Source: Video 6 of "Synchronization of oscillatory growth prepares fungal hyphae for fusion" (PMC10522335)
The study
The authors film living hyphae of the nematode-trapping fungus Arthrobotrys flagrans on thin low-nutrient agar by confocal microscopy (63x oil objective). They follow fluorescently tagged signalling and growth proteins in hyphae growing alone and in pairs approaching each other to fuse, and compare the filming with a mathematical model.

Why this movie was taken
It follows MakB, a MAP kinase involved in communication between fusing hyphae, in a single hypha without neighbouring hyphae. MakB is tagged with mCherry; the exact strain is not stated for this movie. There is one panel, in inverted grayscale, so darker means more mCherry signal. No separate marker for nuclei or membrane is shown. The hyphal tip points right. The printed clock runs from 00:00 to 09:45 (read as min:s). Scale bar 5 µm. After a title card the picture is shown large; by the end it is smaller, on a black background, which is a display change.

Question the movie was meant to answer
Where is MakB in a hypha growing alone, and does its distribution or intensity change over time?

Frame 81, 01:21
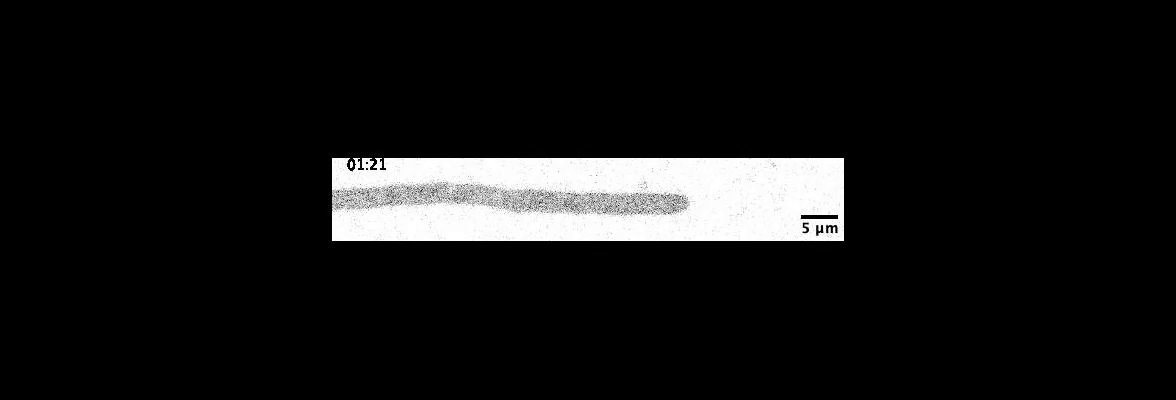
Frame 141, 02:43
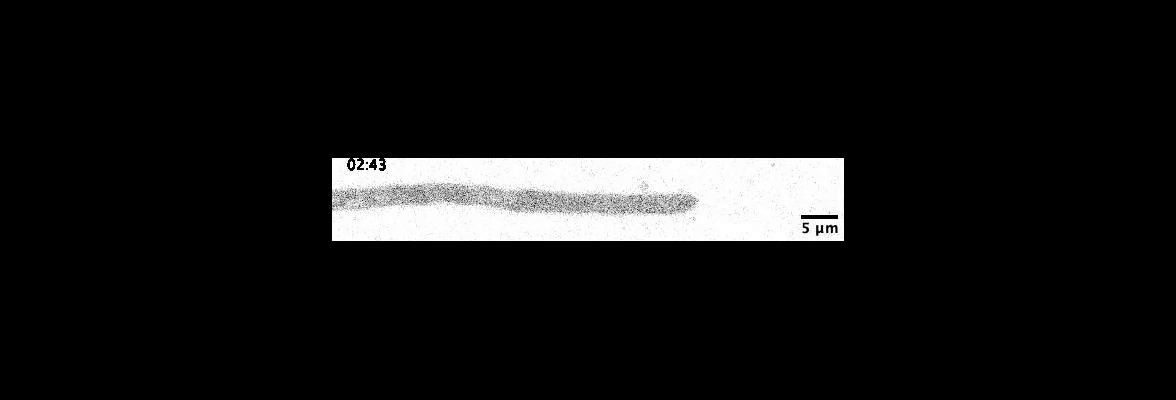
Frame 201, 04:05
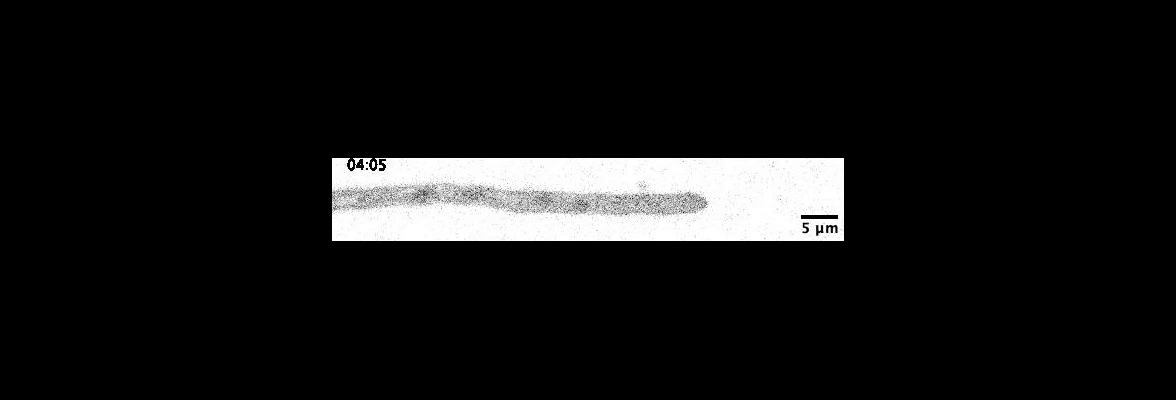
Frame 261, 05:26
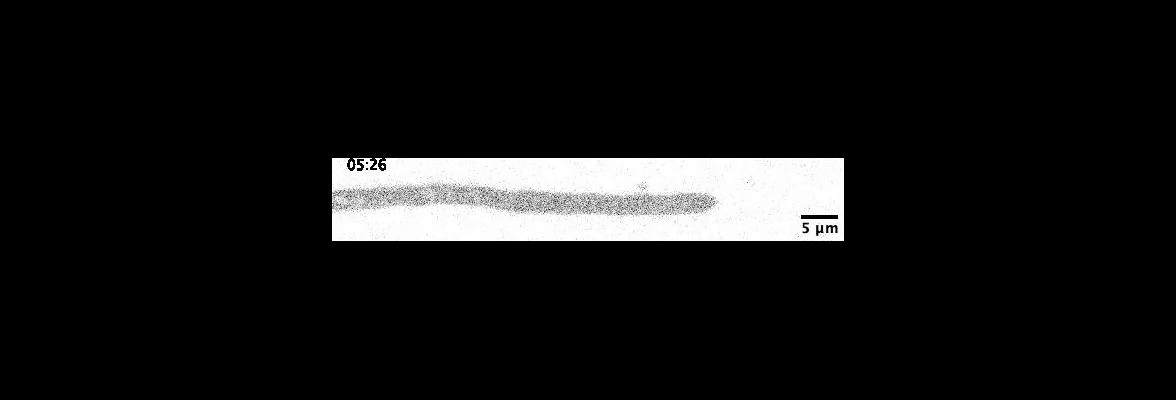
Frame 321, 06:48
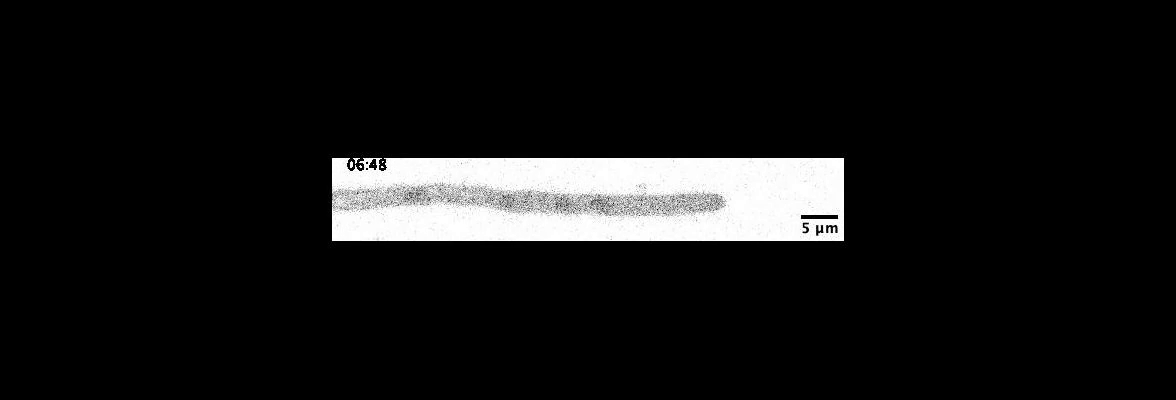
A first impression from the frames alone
Tip extension pulses at the same period as MakB, fastest just before gathering and slowest during it. Seen, from the notes' measurements: extension reaches about 1.1 to 1.2 µm/min while MakB is dispersed and falls to about 0.6 to 0.7 µm/min in each of four gatherings. The fixed phase suggests that growth and MakB location share one clock. Inference: a secretion or calcium pulse at the tip could activate the cascade, MakB activity could end the growth pulse, or both could follow an upstream clock. The displacement from smooth growth is only about 0.1 µm per pulse, so the speeds need independent confirmation.

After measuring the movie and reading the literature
Hyphal tip pulses with MakB, partly apparent
In one lone fungal hypha the tip appears to slow every time the kinase MakB gathers into nucleus-like spots, but the non-growing sides move in and out on the same rhythm, so much of the apparent speed change may not be growth.

The evidence comes from what appears to be one hypha filmed twice, and the decisive test, a wall or membrane marker, cannot be run on these movies. The nearest substitute, subtracting the sideways shift of the outline, went against the finding in the target movie (p = 0.12-0.21).

What is seen is clear. A lone Arthrobotrys hypha extends at about 0.9 µm/min while MakB alternates between a dispersed state and nucleus-like spots. Tracked over 87 real images to about 50 nm, MakB gathers every 142 s and the tip independently shows the same period. Apparent advance is slower in 4 of 4 gatherings (0.58-0.68 µm/min) than in the interval before each (0.93-1.08). Shuffled growth steps rarely do this (p = 0.0003). Video 7 repeats it in 5 of 5 gatherings, the tip lead again preceding the MakB peak by about 20 s.

The difficulty is what the fluorescent edge means. The sides do not extend, yet move outward and inward in nearly the tip's phase, and the tip displacement more than doubles between dim and bright levels, which a simple forward shift would not do. Cortical label, bleed-through or slight swelling could each cause this. Correction removes about three quarters of the contrast here. In Video 7 it leaves a significant remainder in the magenta channel (5 of 5, p = 0.015) but not in the SofT channel (4 of 5, p = 0.17-0.25). In Video 1, a SofT hypha without MakB label, the apparent width pulses more than the tip and correction reverses the phase.

I favour a smaller real extension rhythm enlarged by outline changes, at 55%; a complete outline artefact stands at 30%.

The source paper already says lone-hypha oscillations share the phase of growth oscillations and draws stepwise extension in single cells, with vesicles accumulating and then released on Ca2+ influx. Slow growth during recruitment would fit that scheme (inference). It plots nuclear MakB from this time course but no tip speed. The shared rhythm is therefore known in kind; the measured phase in one hypha, and the caution about the breathing outline, are what is added. Cause is untested: MakB might end growth pulses, growth might trigger MakB, or both might follow Ca2+. A membrane marker filmed with MakB in several hyphae would settle the first question, and loss of makB the second.

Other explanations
1. Entirely an outline artefact: MakB, or bleed-through from SofT if this strain carries it, reaches the cortex before nuclear gathering and pushes every fitted edge outward. About 30%. For: shoulder/core ratio oscillates (R2 0.49, peak 97 s); tip amplitude depends on level; Video 6 corrected contrast is not significant; in Video 1 the SofT width cycle (R2 0.78) exceeds the tip cycle and correction reverses the phase. Against: Video 7 magenta corrected 5/5, p = 0.015.
2. Real cyclic swelling of the apical region by about 3-4% of diameter. About 12%. For: both sides move outward, plateau falls, near-tip total intensity changes little. Against: no wall or membrane marker; label confound unresolved.
3. Periodic focus or stage motion. About 3%. For: width changes. Against: no such period in debris; edges sharper, not blurrier, when wide.
4. Tracking noise or chance: below 1% for the raw pulse; not excluded for the corrected pulse in Video 6.

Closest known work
Nearest, opened: PMC10522335 (source). Same: this movie, and the claim that signalling and growth oscillate together. Different: growth is shown by ChsB, SofT, Ca2+ and kymographs, not tip speed against nuclear MakB. Left as new: the phase (apparent slowing during gathering) in one hypha, and the warning that the outline breathes with it.
PMC13075794 (passages opened): EOP-1 oscillates in lone Neurospora germlings; no extension speed in those passages.
PMC4238974 (abstract only): MAK-2 cascade and SOFT alternate at Neurospora tips about every 8 min.
PMC9882835 (abstract only): wall and secretion balance in tip growth.
Takeshita et al. 2017 (cited by the source; not found by my searches, not opened): Ca2+, actin and exocytosis in oscillating extension, known here only through the source.

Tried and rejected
First debris control sampled the hypha edge; redone on debris. First fractional-level test was spoiled by one outlier frame; repeated. Integrated-fluorescence tip estimate rejected because intensity changes contaminate it. First Video 7 script crashed, replaced. My earlier draft gave no significance test for the corrected Video 7 pulse; a check supplied it, and the green channel failed. Videos 3, 4 and 12 were not tracked, so they are neither support nor control. Subtracting half-width could remove real swelling; it does not prove the removed part false.

